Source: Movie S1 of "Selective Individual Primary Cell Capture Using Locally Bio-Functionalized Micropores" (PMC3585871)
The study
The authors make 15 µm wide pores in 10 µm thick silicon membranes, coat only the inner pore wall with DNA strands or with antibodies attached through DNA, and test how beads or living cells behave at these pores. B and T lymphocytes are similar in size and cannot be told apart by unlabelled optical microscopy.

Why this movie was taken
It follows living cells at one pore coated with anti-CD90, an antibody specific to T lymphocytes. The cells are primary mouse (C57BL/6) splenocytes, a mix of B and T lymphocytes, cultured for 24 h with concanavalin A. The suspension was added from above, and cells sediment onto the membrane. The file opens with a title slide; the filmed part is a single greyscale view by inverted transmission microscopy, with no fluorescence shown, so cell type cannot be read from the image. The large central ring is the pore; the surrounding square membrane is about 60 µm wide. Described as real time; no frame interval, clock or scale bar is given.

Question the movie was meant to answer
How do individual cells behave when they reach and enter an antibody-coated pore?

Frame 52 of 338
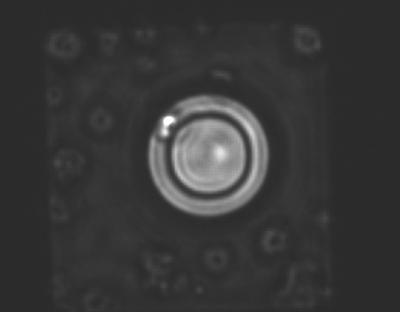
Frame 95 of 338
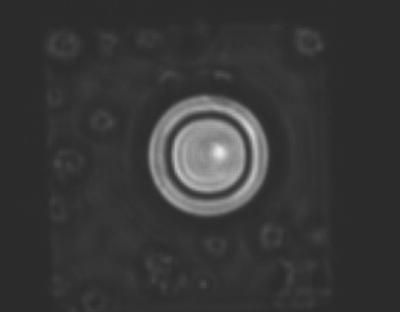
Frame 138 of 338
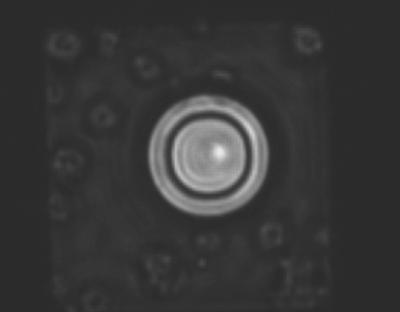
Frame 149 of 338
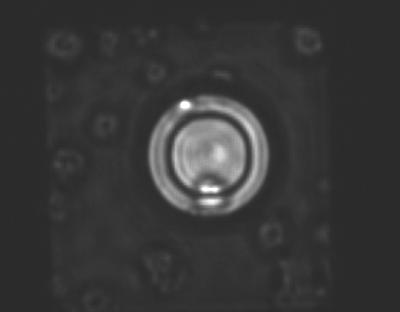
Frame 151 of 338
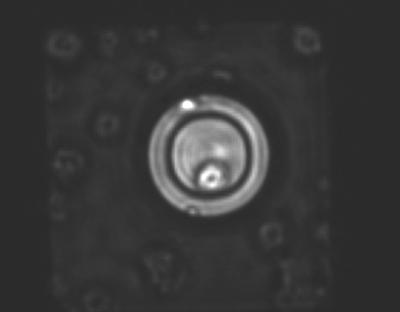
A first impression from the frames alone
A cell that did not hold firmly on bare membrane stopped as soon as it reached the coated wall. Seen: a faint ring-shaped cell beside the pore stays nearly still early on, creeps inward through about 145–193, glints at the rim at 203, is inside by 215 and remains to 338. Inference: if this is one cell, its history is an internal control. Weak inflow could move it on uncoated silicon, yet it stopped at the antibody wall. That argues against this cell being generally sticky and supports a wall-specific interaction such as CD90–antibody bonds. The first captured cell may share this history, since a cell waits on the same side before its late acceleration.

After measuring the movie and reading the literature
Creeping cell halts inside the antibody-coated pore
In one movie, two of the four cell-like objects that entered an antibody-lined pore stayed inside after creeping freely over the membrane, while the three followed in an antibody-free pore all passed; this fits what the paper already claims, but the deciding antibody control was not filmed.

The test that would decide the interpretation, an irrelevant antibody on the wall with labelled cells, was not filmed. What follows is therefore a check of the observation and a partial check of its meaning.

The observation holds. Cell 2 is one cell: forward and backward full-rate tracks agree within 2.6 px on average, and close views and a kymograph show no break between membrane, lip, rim and pore. On the membrane it wandered 3.8 px RMS without progress over 52-140, then moved 26 px inward over 140-184. The surface is not bare silicon but silica blocked with BSA to prevent sticking. Cell 1 shares this history, so both held cells, 2 of 2, were mobile before entry.

'Stopped' must be narrowed. Of four cell-like objects that entered, two passed and two stayed. Passers darken the outer ring by about 70 grey levels as they leave; the held cells never do. So the held cells failed to sink. Cell 1 is nearly still. Cell 2 is not: over its whole stay it wanders 4.1 px RMS, as much as on the membrane, and 2.9 px in a focus-stable window. Its step size is about halved.

The proposed internal control is weaker than written. One of the two passers, a smaller object, also crept over the membrane and then went through the antibody pore. Several objects linger at the lip with no antibody, in both movies. Gravity also acts differently on a flat membrane and a vertical wall, so the surfaces are not matched.

The control movie helps more. In the ODN pore, three of three entries followed to the end passed, and two of those were seen to creep on the membrane first. Two of four held against none of three points the right way but is too few to stand alone. The paper adds the rest: labelled T cells in anti-CD90 pores and no capture in ODN pores.

I therefore put antibody-dependent holding at about 70%, with non-specific wall adhesion and contact with cell 1 as the main rivals. Bonds, antigen and cell type are inferred, not seen. The claim covers these two cells only.

All four figures were viewed; File S1 was not available. The nearest papers opened are the source itself and a later review, which both report pass-or-trap behaviour and clean control pores. Only the pre-entry path and the looseness of one held cell are additional. This is a modest confirmation of a published claim.

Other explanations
1. Non-specific adhesion to the wall of a ConA-activated cell (about 15%). For: objects linger on blocked membrane near the lip without antibody: a streak for the whole main movie, cell 3 from about 190 to 338, and a small object in the control. Against: cell 2 was mobile on the membrane; 0 of 3 control cells held on ODN.
2. Mechanical hold-up by cell 1 or the scalloped wall (about 10%). For: cell 2 sits 35-39 px (7-8 µm) from cell 1 and is loosely held. Against: a passer went by beside cell 1 (144-183); cell 1 itself was held in a pore with no other held cell; control pores with the same geometry do not hold.
3. Slow transit rather than capture (about 3%): 123 frames inside after 215 against about 33-57 for passing events, but the movie ends.
4. A different cell at the rim (about 2%): rejected by full-rate tracking.
5. Antibody-dependent but not CD90, e.g. Fc receptor binding: about 10 points inside the 70%; needs an isotype wall.

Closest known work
Nearest, opened: PMC3585871 (source), same movie, same claim of wall-specific capture, same ODN control; differs only in not tracking cells before entry or after capture. PMC6956341 (opened, targeted passages): review repeating the pass-or-trapped result and no capture in control pores; no tracking. PMC3676332 (search listing only, not opened): adhesion-based endothelial cell capture under shear, related principle. Left as new: the pre-entry track of 2 held cells and the looseness of 1 of them. Searches found no paper following one cell from unmodified membrane to antibody wall; coverage is limited.

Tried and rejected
Different cell at the rim: rejected. Drift as the source of membrane motion: reference objects move less, though one (lower right) itself settled by about 6 px and has RMS 2.4. Spliced or repeated frames: duplicates only in the title slide. Focus as the whole cause of cell 2's motion in the pore: rejected, since it persists in the focus-stable window 252-308 relative to a fixed spot; in shorter windows it is only slightly above cell 1. 'Stopped as soon as it reached the wall': went against the finding, since entry takes about 15 frames and motion continues. 'Membrane history is an internal control': weakened, since one passer has the same history. Mean intensity at fixed sites was uninformative. Sector durations include the rim, so are upper-end estimates. Absolute speeds not attempted: no frame interval.

